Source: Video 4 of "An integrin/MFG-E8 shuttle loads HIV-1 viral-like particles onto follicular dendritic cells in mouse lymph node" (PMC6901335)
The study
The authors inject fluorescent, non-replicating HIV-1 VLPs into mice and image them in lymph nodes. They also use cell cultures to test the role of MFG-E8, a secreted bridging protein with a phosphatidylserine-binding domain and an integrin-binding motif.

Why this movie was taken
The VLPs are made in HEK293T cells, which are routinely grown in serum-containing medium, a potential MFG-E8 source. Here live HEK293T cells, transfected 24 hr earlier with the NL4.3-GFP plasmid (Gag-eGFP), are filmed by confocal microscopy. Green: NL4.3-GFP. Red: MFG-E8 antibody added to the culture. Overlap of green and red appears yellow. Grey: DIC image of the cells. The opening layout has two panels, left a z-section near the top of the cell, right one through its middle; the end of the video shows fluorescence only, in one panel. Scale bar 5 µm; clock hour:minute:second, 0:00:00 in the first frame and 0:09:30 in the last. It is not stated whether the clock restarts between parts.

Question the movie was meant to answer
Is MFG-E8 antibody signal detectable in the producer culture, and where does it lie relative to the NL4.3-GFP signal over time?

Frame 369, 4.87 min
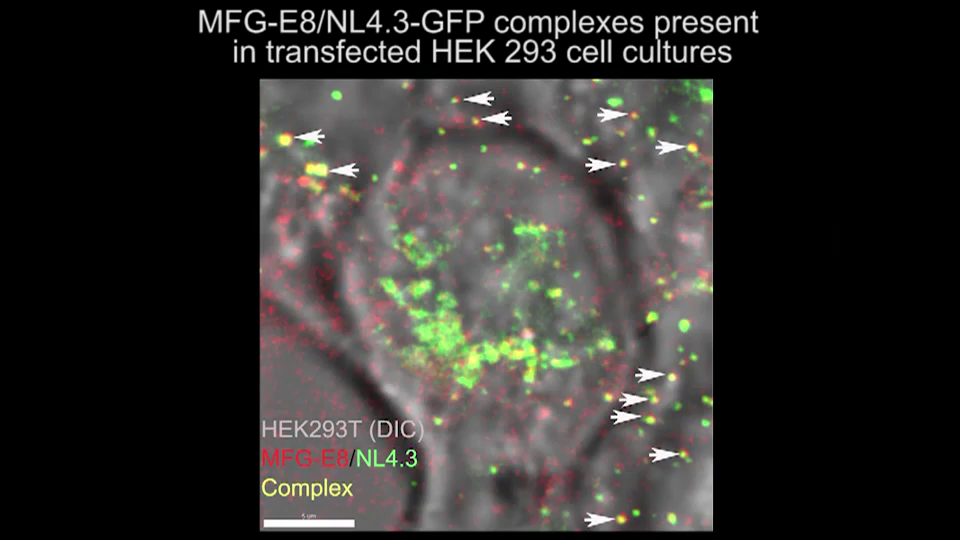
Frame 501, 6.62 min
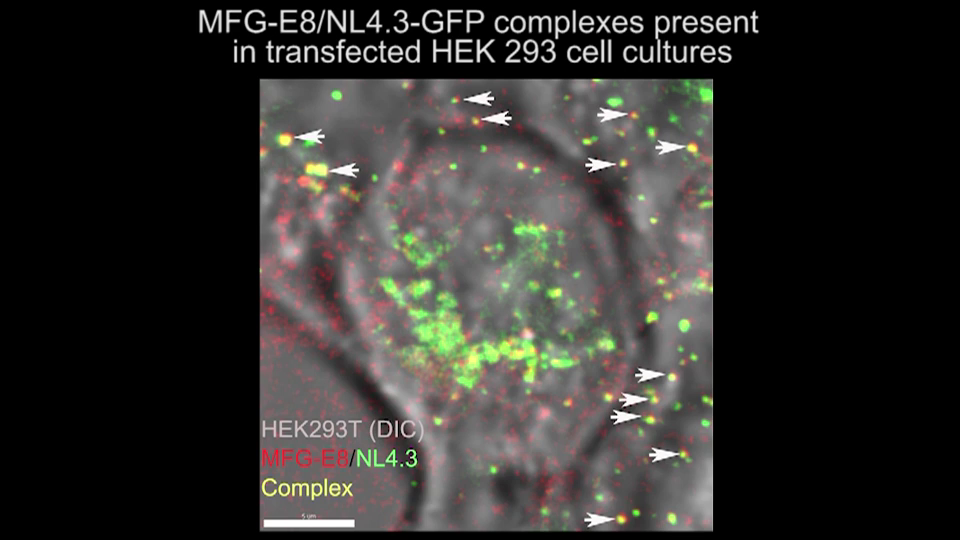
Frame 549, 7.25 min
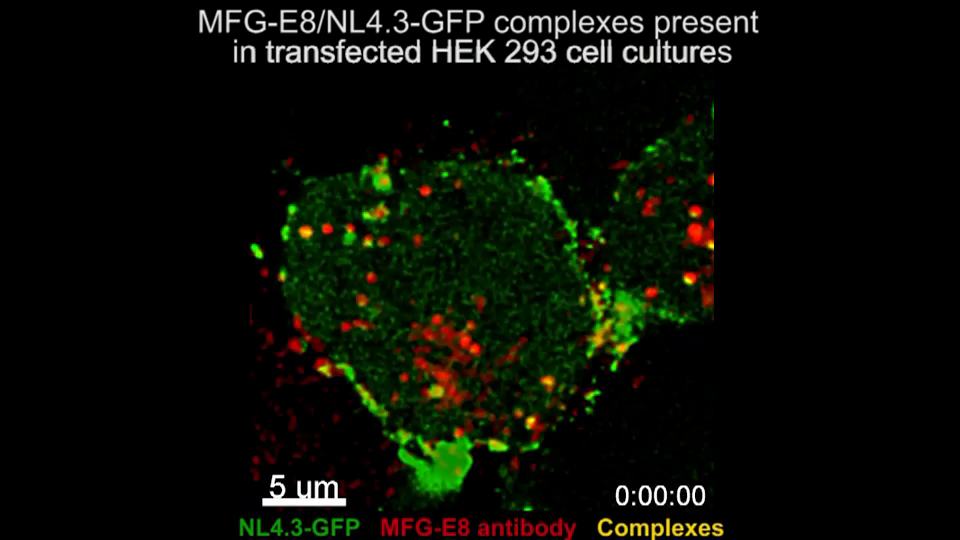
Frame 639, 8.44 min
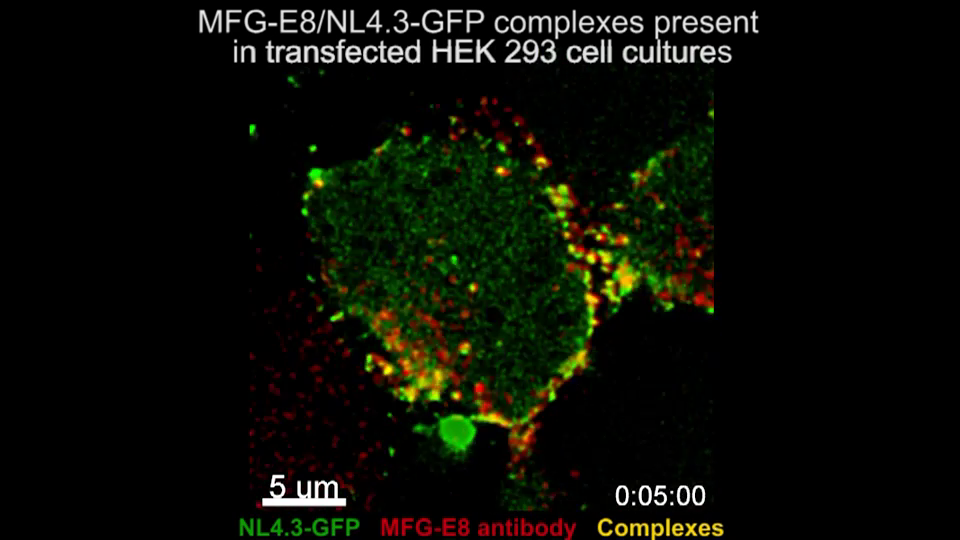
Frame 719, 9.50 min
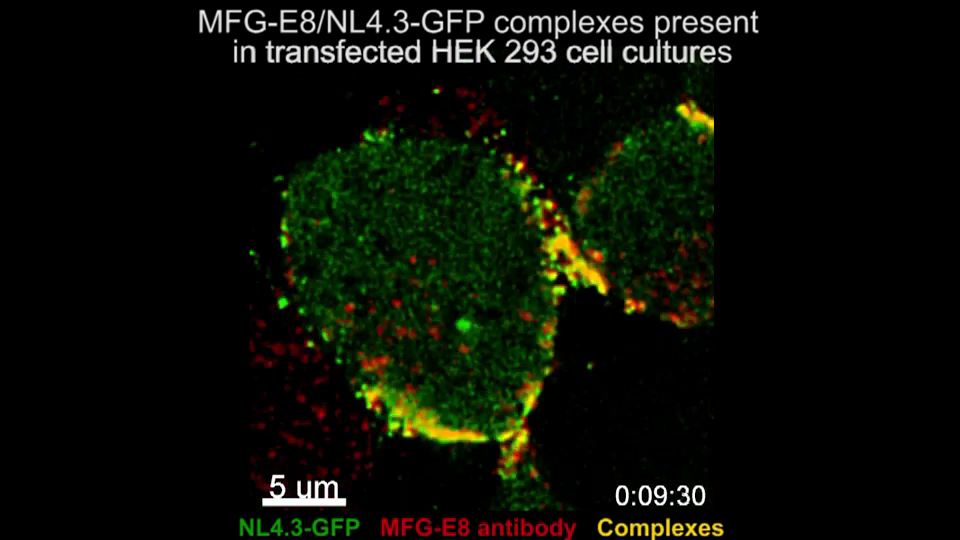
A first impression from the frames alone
Scattered double-positive puncta gather into a few caps on two cells within about 9 min, resembling antibody-driven patching and capping. Seen: loose puncta and a lattice at 1:30-5:00 become a compact contact plaque and a lower band by 8:10-9:30. The neighbour gains a similar plaque on its far margin, while much of the producer's upper-left margin keeps separate, mostly Gag-only puncta. Known: bivalent antibodies can crosslink surface antigens, which patch and cap over minutes. Inference: the antibody used for detection, with or without multivalent MFG-E8-coated particles, may itself reorganise the Gag-bearing membrane. The notes consider lateral clustering and adhesion but not this. A plaque away from the contact argues against adhesion as the only cause.

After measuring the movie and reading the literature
Antibody lights up existing virus patches that consolidate
In one filmed pair of cells, an added antibody progressively stains patches of viral protein over nine minutes; two stained zones look more compact at the end, but much of the change is older patches becoming stained or shifting into view, and whether the antibody pulls them together was not tested.

First, what is missing: no film with Fab, isotype or no antibody exists here, and no 3D stack. Whether the antibody causes capping is therefore untested, and everything below is one recording of one producing cell and part of its neighbour.

The first reader saw loose yellow dots become compact plaques in three places. Two of three hold. At the contact, the largest yellow piece goes from 29% to 80-90% of the yellow area; at the lower margin from 17% to 69-80%, ending at 52%. The third, on the neighbour's far side, is cut by the image border and moves inward about 1.8 um, so it may have entered view already formed. It was the reader's main argument against adhesion, and what it touches is unseen.

Yellow needs two colours, and Gag alone tells a different story. Bright Gag in the field changes by 10% while its red-stained share more than doubles. The contact Gag patch is present in the first frame, mostly unstained; it loosens, then tightens as its area halves. Staining there rises within half a minute, tightening follows after five. The lower band first appears face-on, then narrows while a green ball leaves the section. Whether it gains Gag depends on how that ball is treated: it doubles without the ball, and is flat with it.

Evidence against my reading must be stated. A cap should drain membrane elsewhere, and upper-left edge Gag does fall in both panels (302 to 180 and 190 to 68 px), though the left sector does not fall consistently (262 to 241 and 84 to 127). Contact Gag brightens, and the bottom edge of the middle panel consolidates too, so some gathering is real. The single matched isotype cell shows scattered dots. On the other side, an unstained cell and a human-isotype cell already show polarised Gag.

The literature offers an ordinary alternative. In T cells, Gag patches migrate and coalesce to one pole even without immunostaining (PMC2965768); caps form both spontaneously and after crosslinking (PMC3399408); MLV assembly in HEK293 cells favours contacts (PMC2709449).

The source paper, in Fig 5, its supplement and Fig 7D, reports binding of the antibody only.

Verdict: some late consolidation is real; much of the impression is progressive staining, and probably geometry. Antibody capping stays possible at about one in ten. The useful caution is that this film cannot be read as undisturbed Gag movement.

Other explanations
Shares are judgements and overlap.
1. Antibody-driven patching and capping as main cause (about 12%). For: bivalent IgG, particles with many copies, minutes of delay, upper-left Gag loss in both panels, scattered puncta in the 1 matched isotype cell. Against: Gag patches precede label; left sector shows no consistent loss; much marginal Gag stays punctate; polarised Gag in S1A and S1B; 1 of the 3 claimed caps may simply have entered view.
2. Antibody-independent lateral coalescence (about 40% as source of the true compaction). For: shown in T cells without immunostaining (PMC2965768). Against: polarising T cells, not HEK293T; no antibody-free film here.
3. Contact-directed assembly or adhesion (about 15% for the contact plaque). For: known for MLV in HEK293 producers (PMC2709449). Against: contact Gag area falls; no receptor-bearing target identified. The far plaque is weak evidence against adhesion, since it lies at the crop edge where another contact could be unseen.
4. Section or focus change accounting for all compaction (about 20%). For: two-dimensional sections, changing top section, ball leaving. Against: steady DIC sharpness; bottom consolidation in the middle panel too. Needs a z-stack.

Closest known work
Nearest, PMC2965768 (opened): Gag-YFP patches move laterally and coalesce at one pole of living T cells, also without immunostaining, so not caused by antibody; Gag also copatches with antibody-crosslinked CD43 and PSGL-1. Same: scattered Gag patches gather into a cap in living cells, with antibody effect considered. Differs: polarising T cells, no MFG-E8. Left as new: only that a similar, partial consolidation is seen in 1 HEK293T recording under MFG-E8 antibody.
PMC3399408 (opened): review setting antibody-induced capping beside Gag polarisation and noting that caps also form spontaneously.
PMC2709449 (opened): MLV assembly in HEK293 cells about 10-fold more frequent at cell contacts; says HIV-1 particles tend to aggregate at contacts.
PMC6334456 (search only, not opened): Env and Gag trafficking to the T cell synapse.
8 searches found no MFG-E8 antibody capping of Gag cells; openly licensed titles and abstracts only.

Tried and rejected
First ring segmentation merged neighbour and producer; its Gini and sector values are discarded. The second cut the contact imperfectly, so fixed zones were used. An earlier claim that the upper-right margin gained Gag is withdrawn: the fixed zone rose 789 to 1,654 px but an edge band there fell from 49 to 36 in mean, and the contact moves into that zone. An earlier claim of no drain is also withdrawn after a check. DIC sharpness cannot exclude small z shifts. Comparison with control stills was by eye only.

